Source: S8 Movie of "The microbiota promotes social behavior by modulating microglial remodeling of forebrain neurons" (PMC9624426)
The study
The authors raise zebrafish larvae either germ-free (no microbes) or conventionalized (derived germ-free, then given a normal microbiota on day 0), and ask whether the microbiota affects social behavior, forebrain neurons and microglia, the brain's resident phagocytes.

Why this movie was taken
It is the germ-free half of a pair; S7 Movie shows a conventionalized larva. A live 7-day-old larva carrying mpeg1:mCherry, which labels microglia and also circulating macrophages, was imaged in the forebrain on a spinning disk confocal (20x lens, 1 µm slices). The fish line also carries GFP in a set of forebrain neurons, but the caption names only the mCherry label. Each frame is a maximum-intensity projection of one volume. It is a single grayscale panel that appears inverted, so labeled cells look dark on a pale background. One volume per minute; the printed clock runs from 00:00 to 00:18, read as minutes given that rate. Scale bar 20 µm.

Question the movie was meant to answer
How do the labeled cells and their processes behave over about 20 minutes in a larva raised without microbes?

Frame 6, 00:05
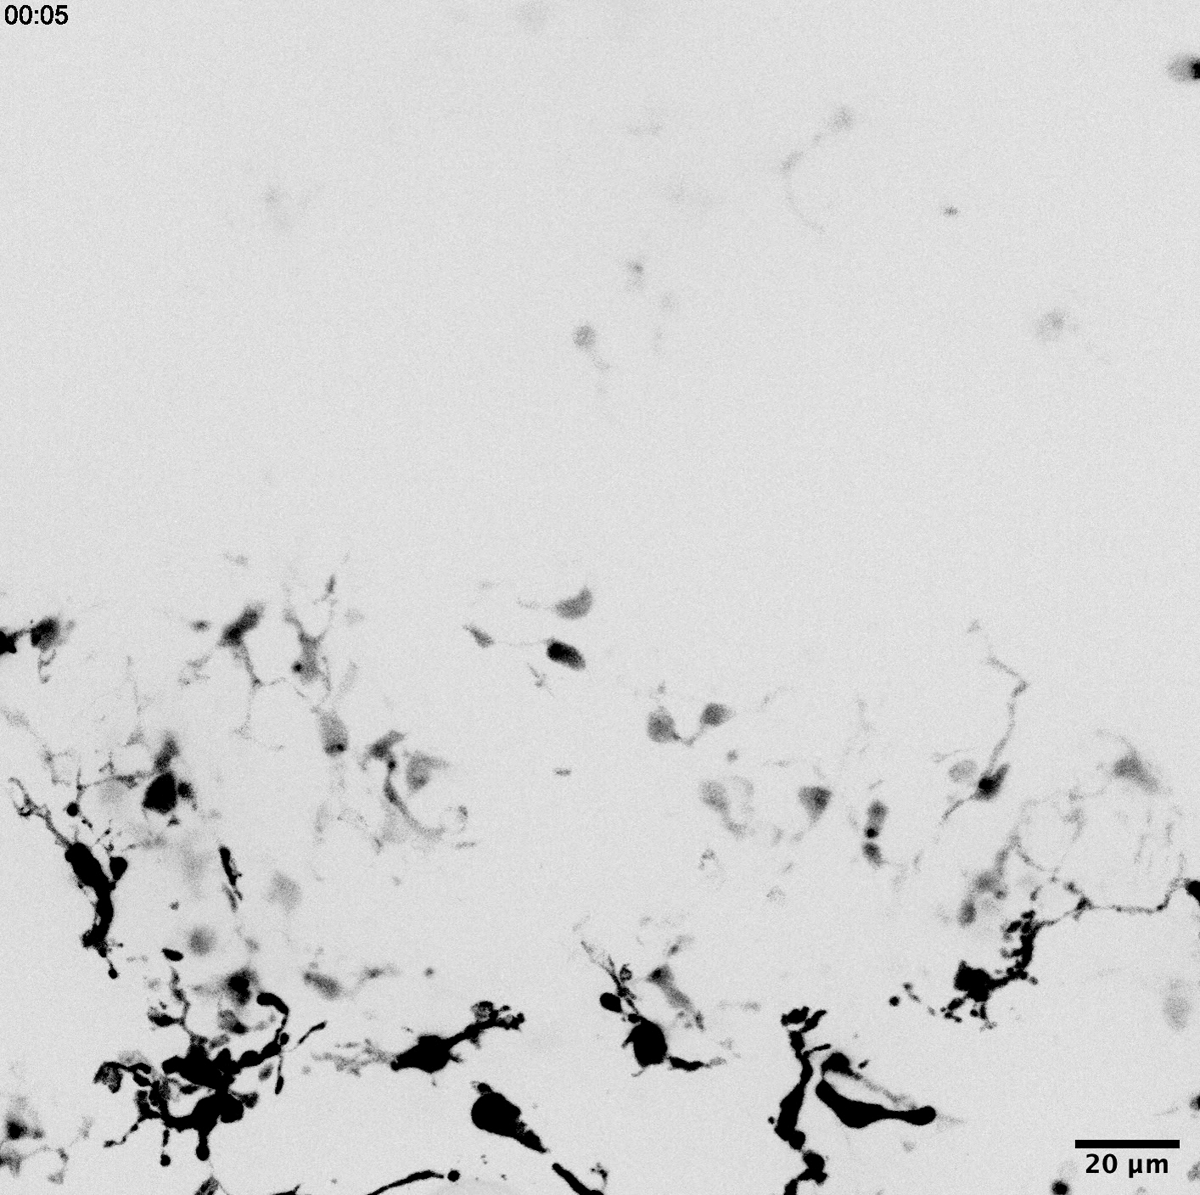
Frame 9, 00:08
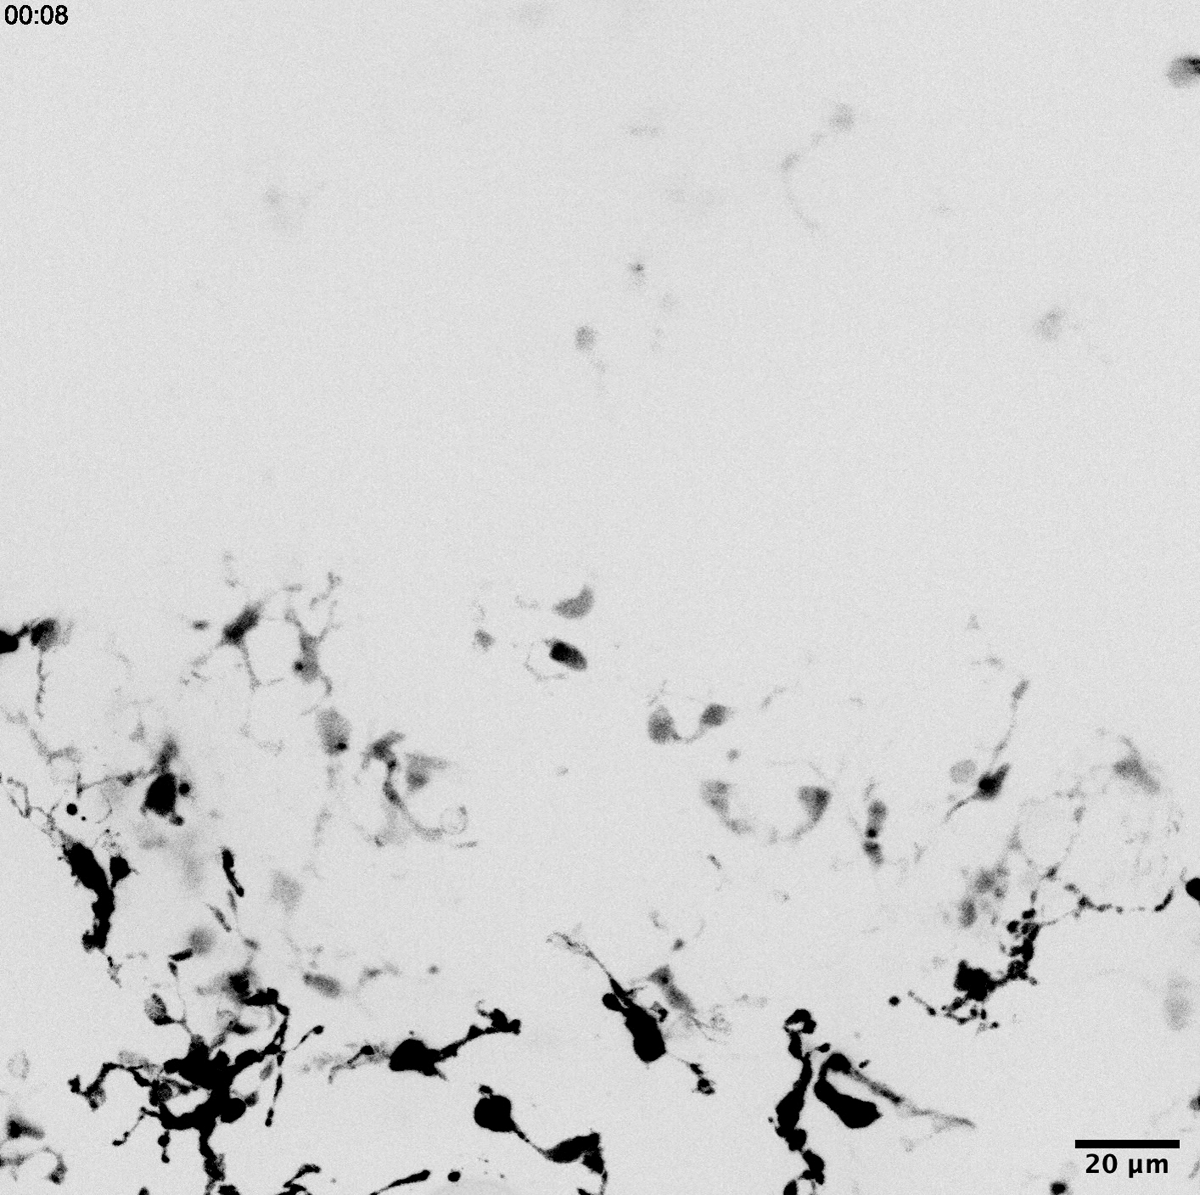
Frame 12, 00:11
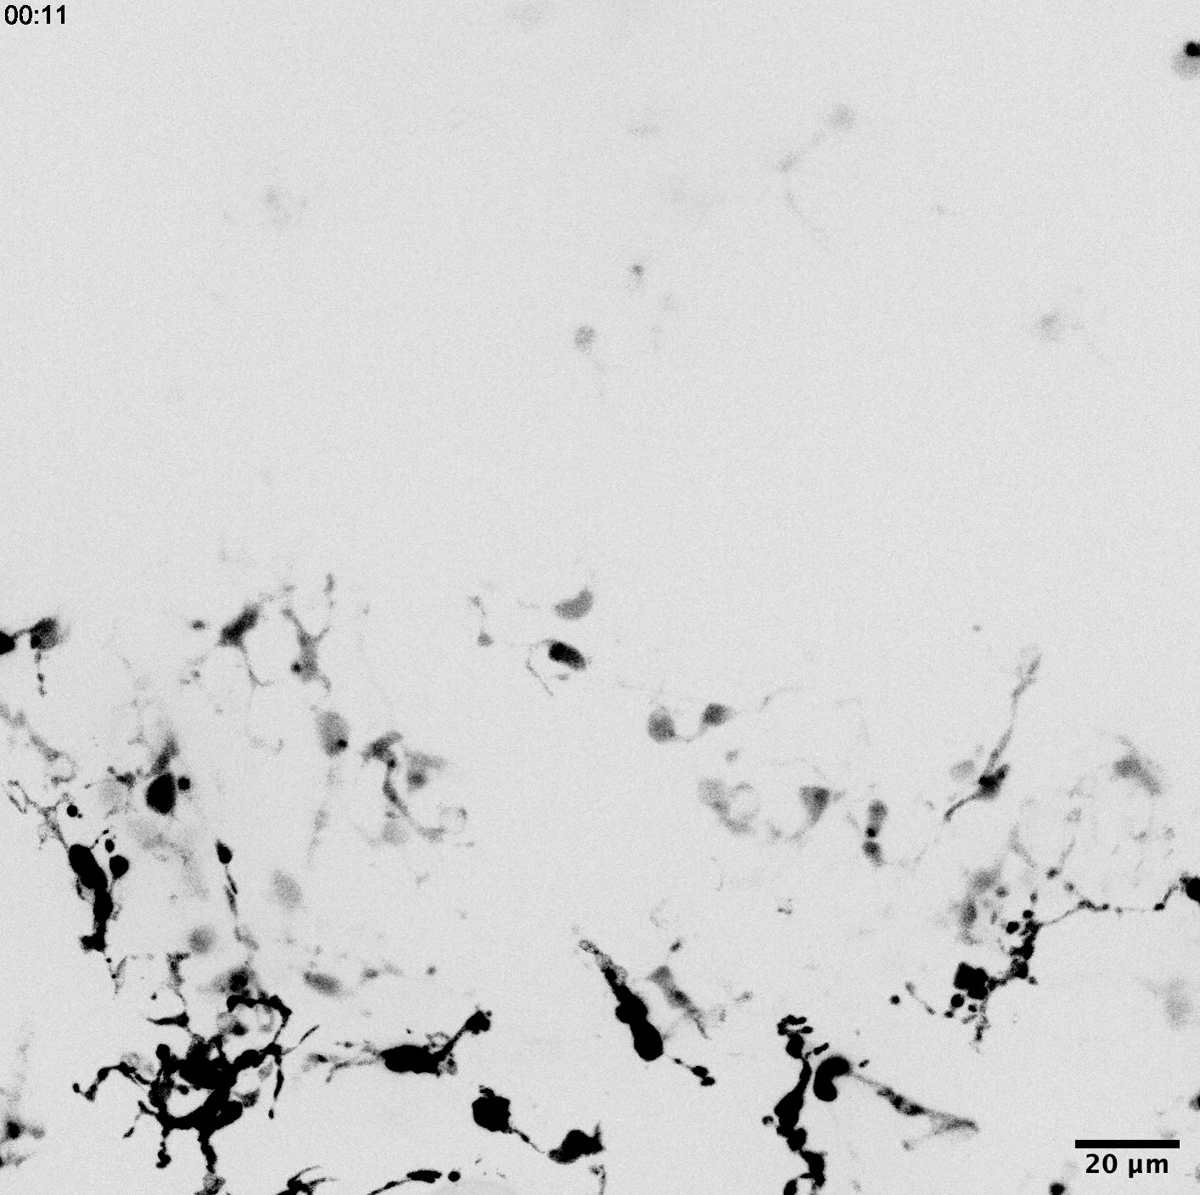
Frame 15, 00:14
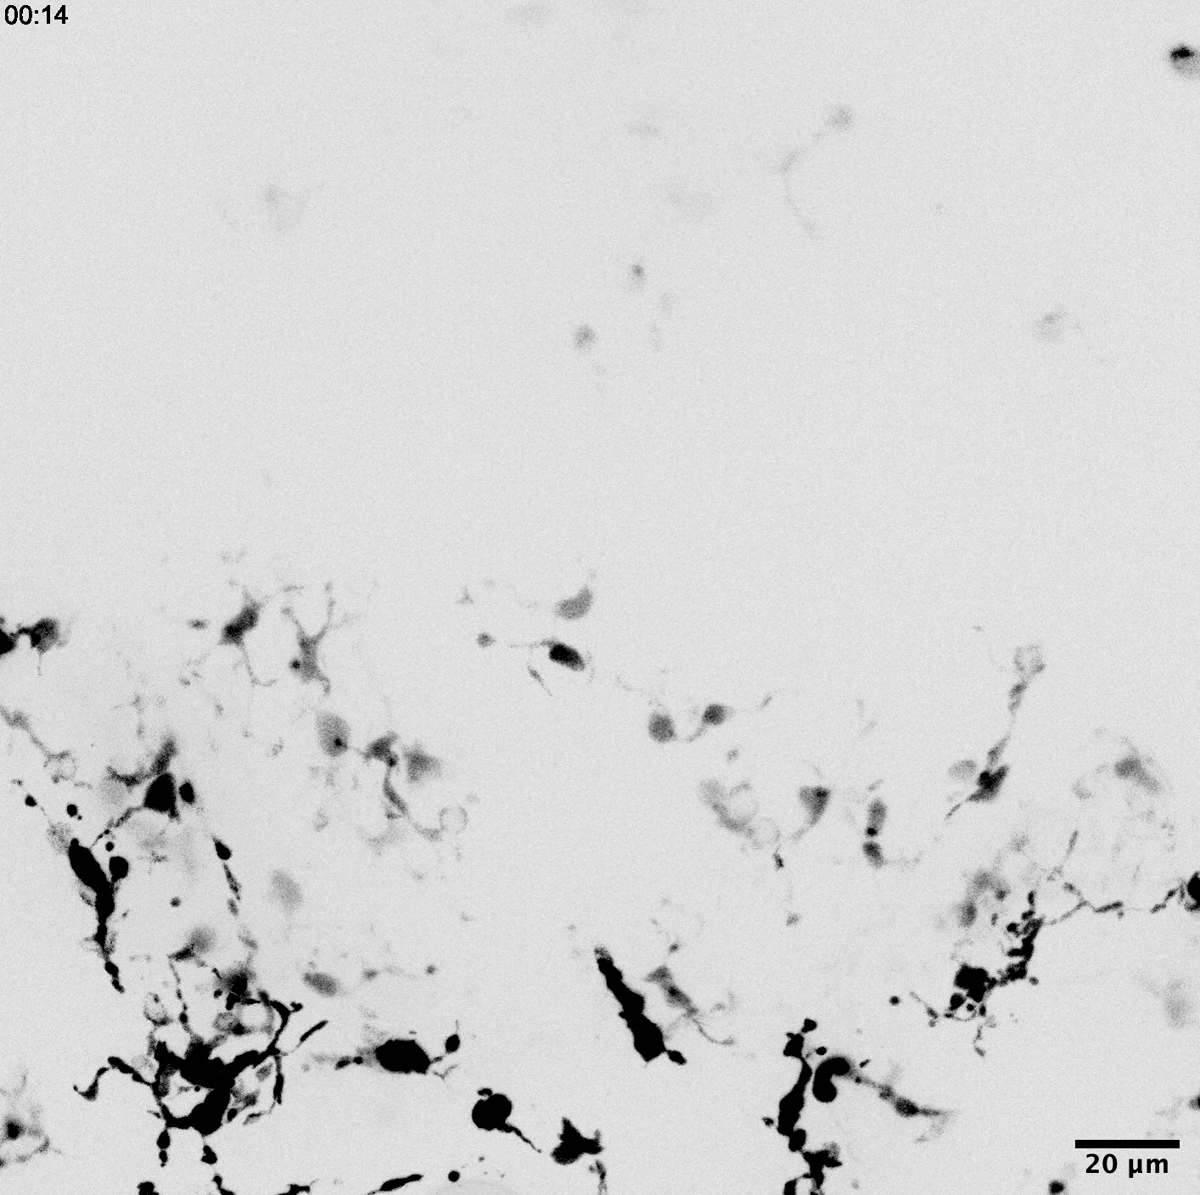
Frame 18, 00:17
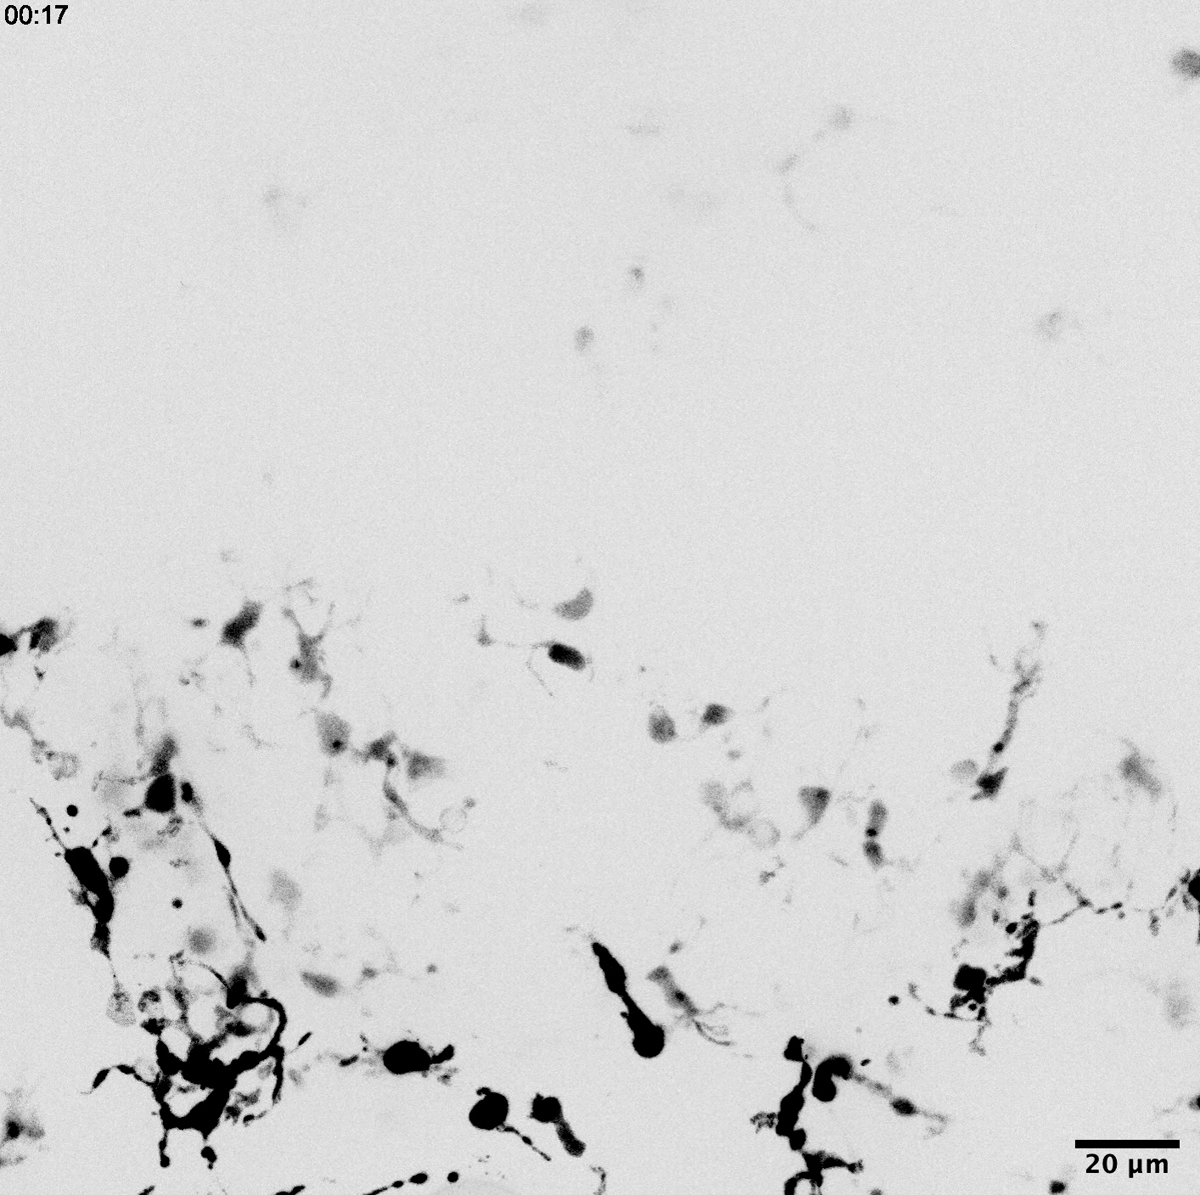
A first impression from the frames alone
A thin lacy arm is built first, filled with bulk cytoplasm, then pinched at its base. Seen: a tuft is replaced by a thin arm with lacy endings. The arm widens into a speckled sleeve, strongly labeled cytoplasm enters it until about 00:14, and it narrows to a thin neck by 00:18 without obvious draining back. The rear of the cell barely moves. Inference: scout protrusion and volume commitment may be separate steps, with contraction driving the flow. The final neck could precede translocation of the body, arm retraction or shedding of a fragment.

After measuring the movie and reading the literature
Brain phagocyte fills a thin arm late
In a live zebrafish larva a phagocyte puts out a thin, lacy arm and a few minutes later the arm thickens with strongly labeled contents while the body stays put; 3 of 10 cells I inspected in two movies do this, one of them in a control fish, so it is most likely an ordinary step of cell movement.

Microglia and macrophages move by sending out processes and sometimes bringing the body after one of them. The question was whether a bright cell in this germ-free larva separates these steps: thin arm, later contents, final neck.

What cannot be tested comes first. The movie is a projection with no nuclear, actin or myosin label, so true volume transfer, nuclear position and contraction are unknown. Whether the cell is a microglia or a macrophage outside the brain is also open.

The order of events is real. A tuft (frames 1-5) gives way to a thin lacy arm (6-9), a speckled sleeve (10-11), a solid arm (12-18) and, in frame 19 only, a thin neck, with negligible drift. Arm area rises from 16 to 42 um2 between frames 10 and 14 as the body narrows from 9.2 to 5.4 um, and the trend holds at three thresholds. The body shifts about 1 um. But the body shrinks largely before the arm fills, and a side bulb at the arm base is absorbed, so the source is partly local. Arm area then falls from 43 to 31 um2 over frames 17-19, so draining is possible.

Three of ten cells inspected show a thin arm that later fills. In cell B, mostly unsaturated, the arm's share of signal goes from about 0.2 to 0.67, robustly to floor and cut line, with a 40-42% fall in the body, and a granule climbs the arm at about 2.5 um/min. Against transfer, B's arm brightens over frames 11-16 with no loss from the body, and gains about twice what the body loses. In the control larva one cell builds, fills and moves into its arm within about three minutes. Six cells keep thin arms that do not fill, and one loses a thick arm. One more apparent case is probably a passing cell.

The best reading is an extend-then-translocate step, completed in 1 of 3 filling cells. The neck is one frame in one cell and may mean translocation, retraction, beading or shedding. A germ-free effect is not supported.

The source paper plots variance of process length and segments and does not describe this. Process extension followed by soma translocation is already known in microglia, and zebrafish microglia commit the centrosome and endosomes to one branch. What is left is a delay between arm and filling, and a near-isolated filled arm, each seen in one cell.

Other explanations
1. Rotation, tilt or depth change as the main cause: about 20%. For: maximum projection, saturation, cell B's rising total (about 4900 to 7000) and unmatched early gain. Against: thickening advances along an existing arm in A while the body narrows; granule transit and late 40-42% body loss in B.
2. A second cell crossing: about 5% for A. It probably happens at the round cell (485,1120), where a mass enters on one side and leaves on the other. No incoming mass is seen at A.
3. Fragment shedding: about 5%. For: neck and 25-31 um2 lobe in frame 19. Against: bridge signal remains; one frame; movie ends.
4. For the neck alone: transient beading or the start of arm retraction, about as likely as a prelude to translocation. For: falling arm area in frames 17-19, beaded rear process of the same cell, retracted thick arm at (820,1070).
5. Late cell division: under 5%; unequal elongated lobes, no rounding first.
6. Germ-free effect: not supported; one control cell does it and the paper finds no kinetic difference. Rates were not compared here.

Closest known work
Nearest opened: PMC12782555, reactive mouse microglia extend several processes, then the soma translocates along some of them while others retract; it says embryonic mouse microglia alternate process extension and soma translocation (Smolders et al. 2017, not read). Same: arm first, body later. Left as new: minute-scale view of the arm thickening before the body moves, and a one-frame neck; neither is described in the passages read.
PMC9674339 (opened): zebrafish microglia, centrosome enters one branch (about 2 um/min on average), followed by Rab5 endosomes. Same: contents committed to one existing branch; differs: organelles.
PMC12307229 (opened): Dock8-deficient dendritic cells make several protrusions and fragment; bears on shedding only.
PMC6855094 (opened): zebrafish microglia bodies become mobile near tau neurons; displacement only.
PMC8732885 (opened): embryonic microglia review, soma translocation.
PMC6391022 (not opened, abstract): cytoplasmic inflow into blebs of zebrafish germ cells without total volume change.
PMC7480866 (not opened, abstract): model of push-pull and rear-squeezing migration.
PMC5702045 (macrophage migration modes in zebrafish): unavailable.

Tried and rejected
Drift and repeated frames excluded. Round cell (485,1120) rejected as a second filling-and-pinching case: probably a passing cell. Integrated intensity in cell A unusable (saturated). A first granule finder locked on the body; restricted to the arm it agrees for frames 17-19, but its frame 12-16 positions are ambiguous with the body and are not used. The faint blob beside B dims (343 to 238) as B's arm brightens, so a global brightness change is not the cause. The cell survey used spaced frames for several cells and can miss brief events.

